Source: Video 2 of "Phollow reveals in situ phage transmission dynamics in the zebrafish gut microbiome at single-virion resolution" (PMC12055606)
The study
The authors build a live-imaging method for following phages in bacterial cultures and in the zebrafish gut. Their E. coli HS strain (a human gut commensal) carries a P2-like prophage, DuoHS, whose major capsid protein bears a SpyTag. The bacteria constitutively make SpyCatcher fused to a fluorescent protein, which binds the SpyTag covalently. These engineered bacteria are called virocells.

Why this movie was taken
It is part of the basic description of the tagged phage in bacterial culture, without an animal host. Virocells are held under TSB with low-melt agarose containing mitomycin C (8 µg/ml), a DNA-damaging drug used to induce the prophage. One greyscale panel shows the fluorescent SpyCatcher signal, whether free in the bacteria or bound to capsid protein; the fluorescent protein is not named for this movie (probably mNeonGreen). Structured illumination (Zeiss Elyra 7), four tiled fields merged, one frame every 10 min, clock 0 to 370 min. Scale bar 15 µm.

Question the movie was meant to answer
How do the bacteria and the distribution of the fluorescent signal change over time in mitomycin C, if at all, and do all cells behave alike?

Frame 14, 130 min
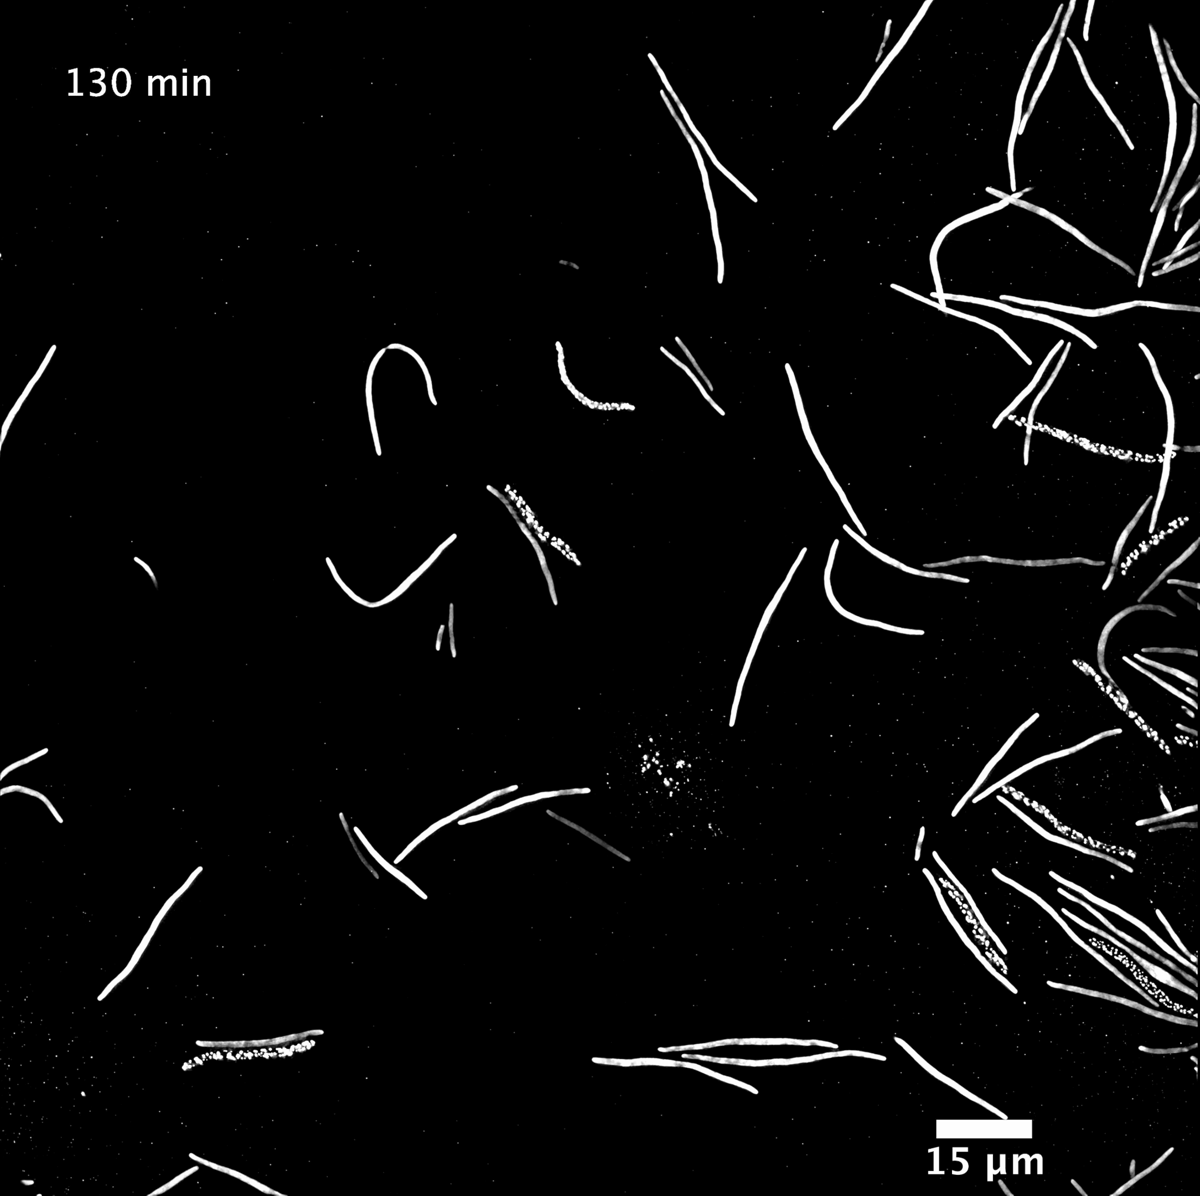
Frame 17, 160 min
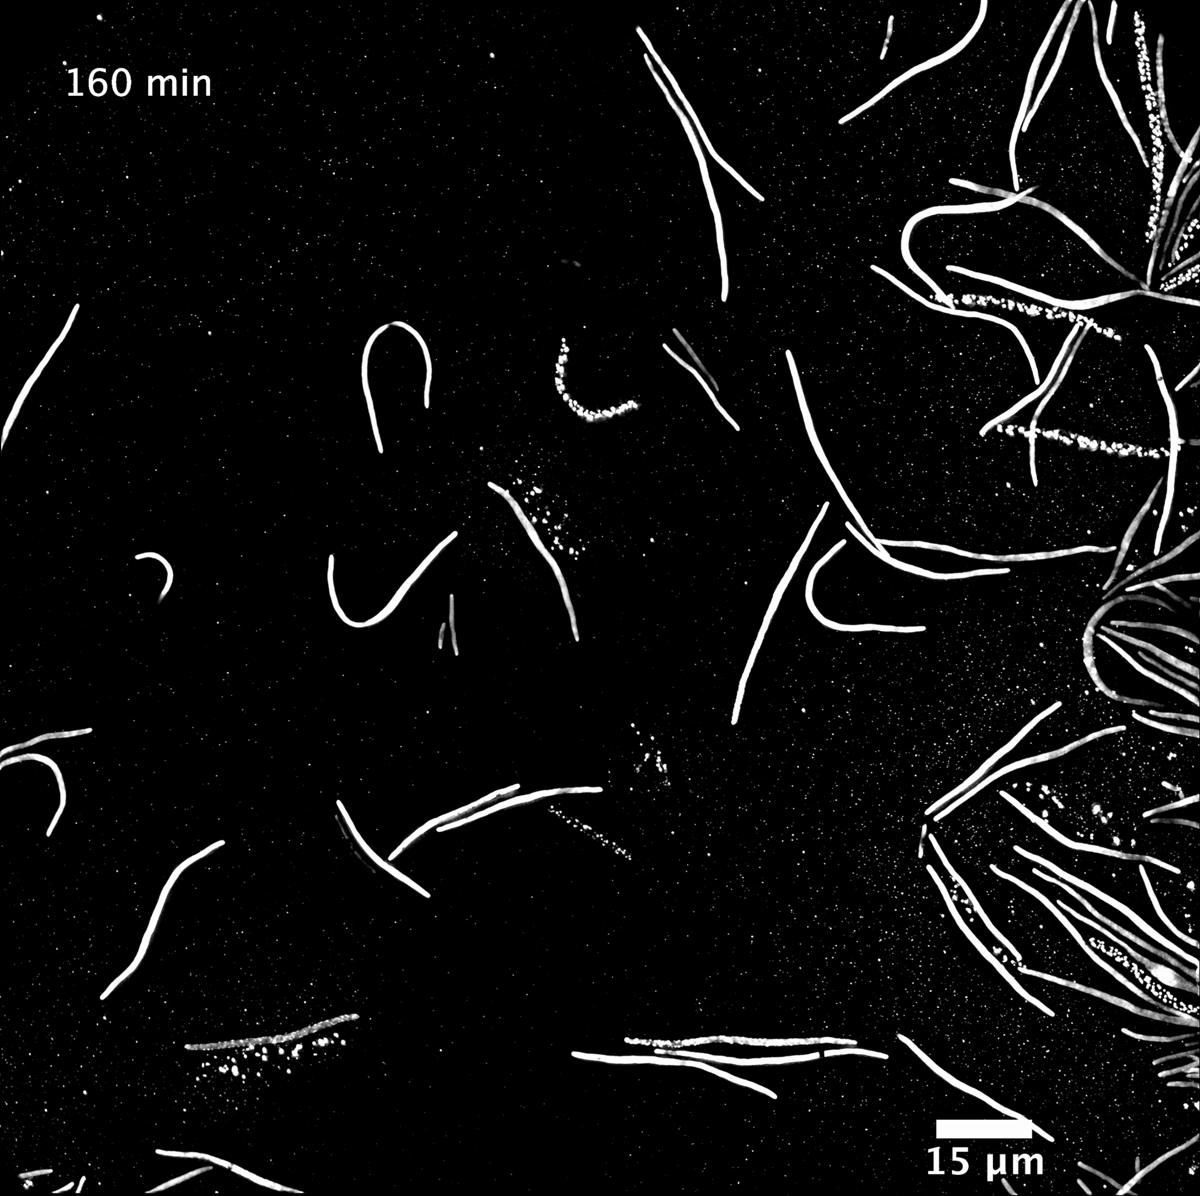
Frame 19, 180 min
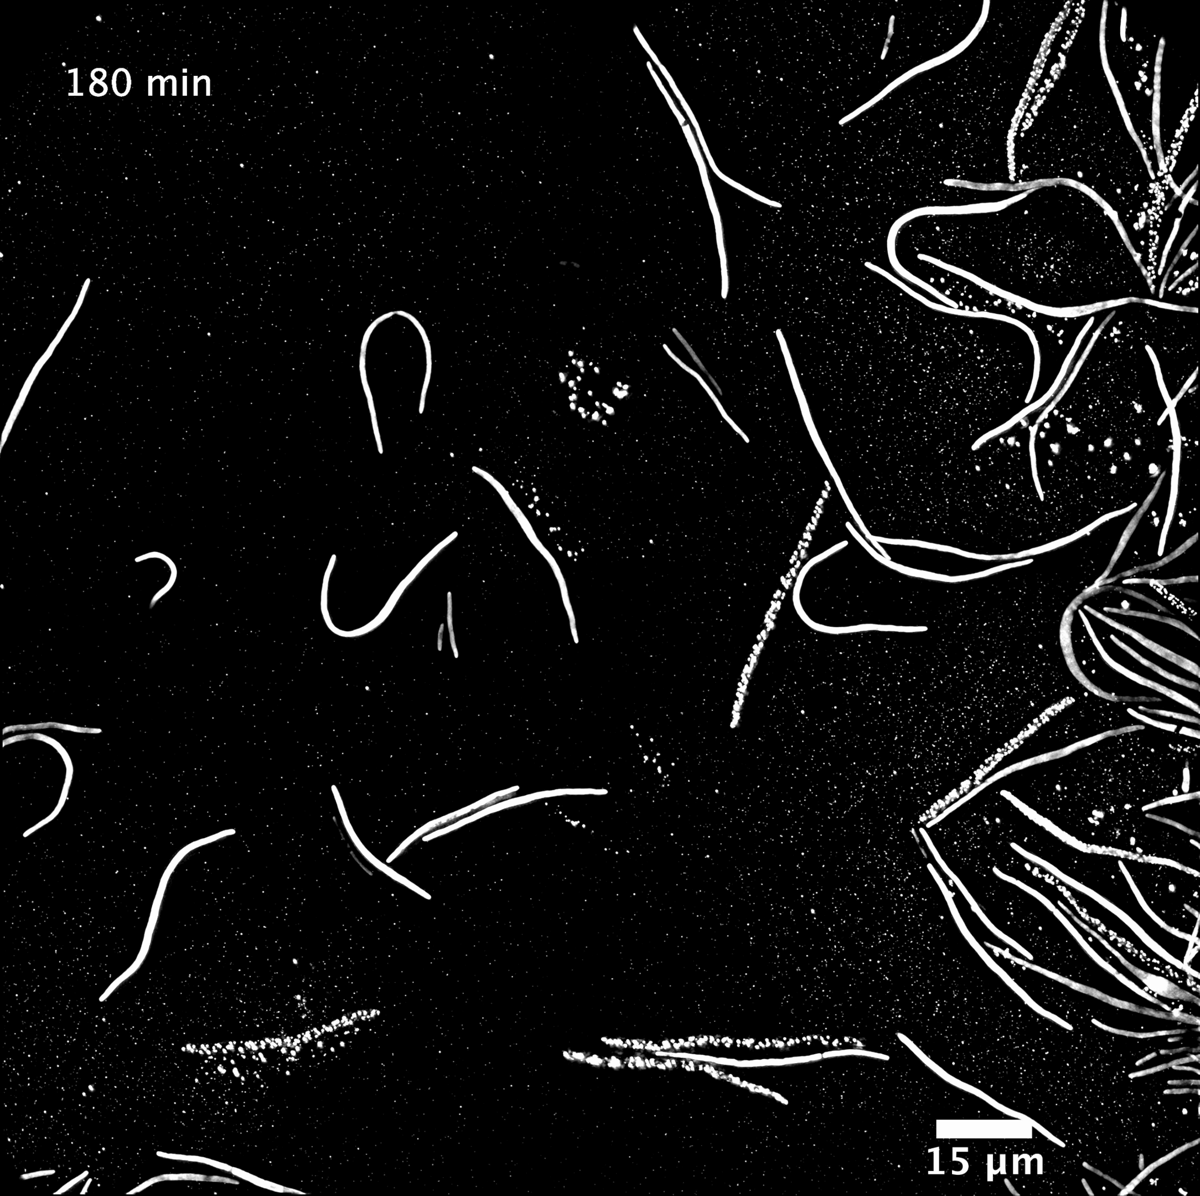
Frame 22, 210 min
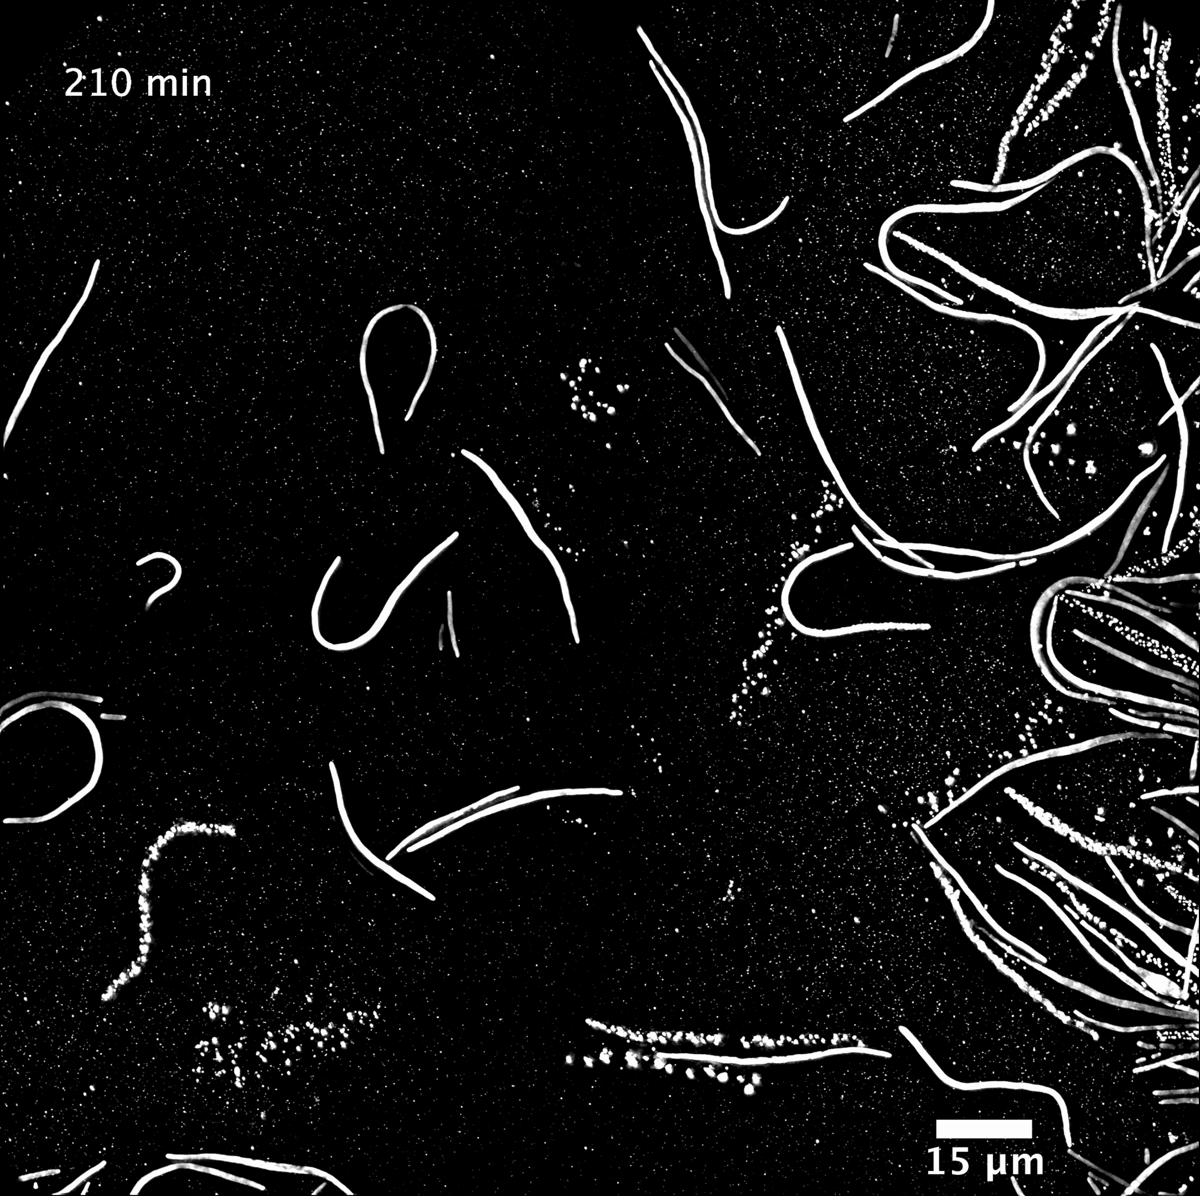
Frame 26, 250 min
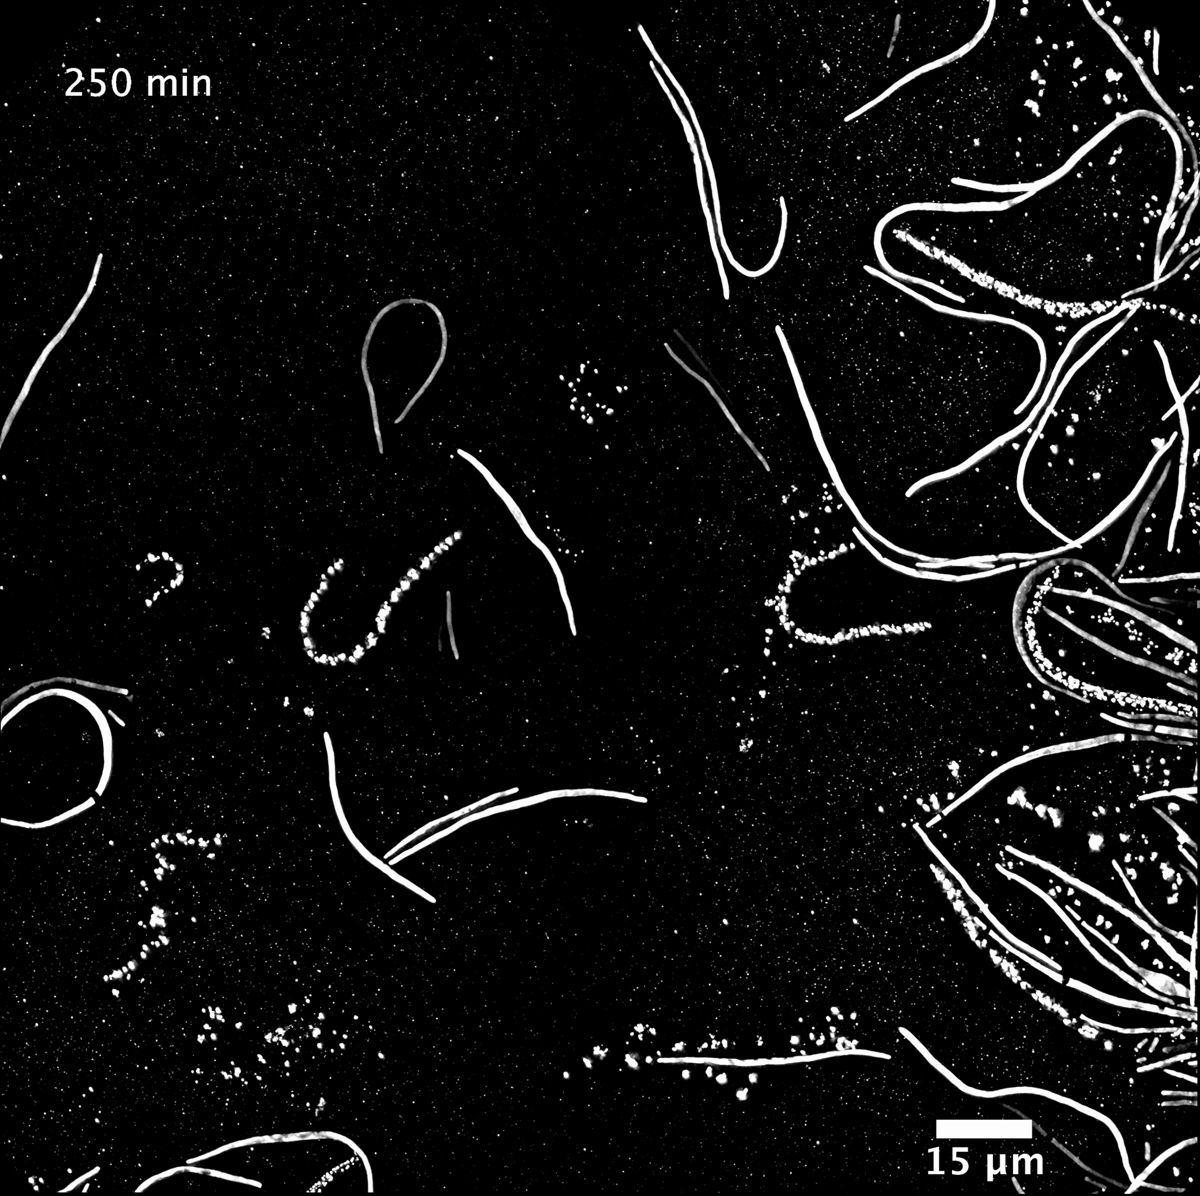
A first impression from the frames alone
Capsid foci appear in one part of a filament before the rest. Seen: the curved cell is granular toward one end and smooth at the other at 130 min, and fully granular later. At 210 min the long crowded filament looks rough toward one tip while its other part is smooth, and it is granular throughout by 220. The J-shaped filament is uneven at 230 before becoming granular. Known: filaments blocked in division often contain several chromosome copies, so several prophage copies may share one cytoplasm. Inference: induction, capsid synthesis or focus nucleation may start locally, perhaps at one nucleoid or pole, and spread. SpyCatcher depletion from one end is another reading.

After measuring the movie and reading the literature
Phage spots usually appear throughout a filament together
In 7 of 10 drug-treated bacterial filaments measured, phage spots began showing in every third of the cell in the same 10-minute frame; one short cell was clearly further along at one end, and what causes that is untested.

This movie cannot show order within 10 minutes, and it has no DNA label, depth or unclipped signal. Where foci start, and why, is therefore untested.

In mitomycin C the bacteria elongate, their even fluorescence breaks into capsid foci, and many burst. The first reader proposed that foci appear in one part of a filament first, perhaps at a nucleoid or pole, and spread.

I straightened fourteen filaments and could compare ten by thirds. In 7 of 10 the outline roughened at least 1.9-fold in every third in the same frame. Four of the ten were already well granular when first seen to change, so only six were caught early enough to inform about order.

The three named examples differ. The curved cell is truly uneven: its right third is about three times rougher than its left, and the difference has mostly gone ten minutes later. Its smoother end has begun as well. The upper filament has a beaded tip, but a similar slope was there the frame before and its middle is saturated. The J-shaped filament roughens along its whole length. A dim, unsaturated filament caught halfway is even over 29 µm. I saw no moving front in any cell.

I first thought saturation explained the smooth parts. It can: brightening the dim filament with a gradient and clipping it created a false one-end-first texture. But several measurements limit this. The smoothest third is the most saturated in only 6 of 10 cells. Clipping hardly changes outline ratios. Two thirds of the curved cell with equal saturation differ twofold in outline, and its smoother end had been the dimmer one. Its unevenness is probably real. Upper, mid2 and centre also show some unevenness by permutation, uncorrected for multiple cells.

The paper reports smooth-to-focal redistribution and shows static filaments with uneven or serpentine foci; its guide warns that unbound Catcher can obscure foci. I found no account of order along the cell. In lambda, induced prophages on different chromosome copies already are known to form separate compartments that progress unequally (PMC7393140).

So the observation holds clearly for one of ten cells and weakly for another. Local initiation followed by spread is not supported. What could be new is small: one P2-like filament with one end ahead by up to about one frame, cause unknown. Imaging every minute at unsaturated exposure, with labelled DNA, would decide.

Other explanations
1. Local assembly in separate phage compartments that progress unequally. For: the curved cell; known in induced lambda lysogens (PMC7393140). Against: 1 clear cell of 10; leftup even; no DNA label. About 22%.
2. Tilt or focus differences along the cell. For: TIRF-type illumination is the stated default and depth varies over 1.36 µm along the paper's filaments. Against for the curved cell: uniform width and outline in the frame before. About 10%.
3. A wave spreading from a pole. For: beaded tip of the upper filament. Against: no front over two or more frames in any cell; the whole upper filament is granular one frame later. About 4%.
4. SpyCatcher depleted at one end. For: loss of saturation at the curved cell's rough end (0.7 to 0.1). Against: foci formation itself does that; a small cytosolic protein should mix along 19 µm within a frame (inference). About 3%.
5. Tile seam. The curved cell lies near the probable seam (x=600), but its change is at about x=565-590. Tile layout is inferred, not stated. About 1%.

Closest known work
PMC7393140 (opened, passages): in induced E. coli lambda lysogens, prophages on different chromosome copies form separate compartments with unequal DNA and lytic-reporter levels; in infected cells, diffuse capsid signal precedes foci, which form preferentially at phage DNA clusters. Same: induced prophage, unequal progress within one cell, capsid foci. Different: lambda, heat induction, gpD fusion, labelled DNA, no long mitomycin C filaments. Left as new: at most one P2-like filament in which one end's foci are ahead, with no evidence of cause.
PMC12055606 (source, opened): uneven and serpentine foci, no order in time.
PMC9067925 and PMC5300877 (search abstracts only): jumbo-phage bouquets; individual phage DNAs in one cell. Neither tests capsid timing along a filament so far as the abstracts show.

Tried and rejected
Traces that jumped to neighbours (bottom pair, topA) or ran off the cell's end (S-shaped cell) were dropped, leaving 10 of 14. A synthetic pool-plus-foci simulation was over-saturated and not used. Saturation as the full explanation of the curved cell was tested and came out against. Permutation p-values are uncorrected; with ten cells and two measures, one or so below 0.05 is expected by chance. Frame duplication: none found.

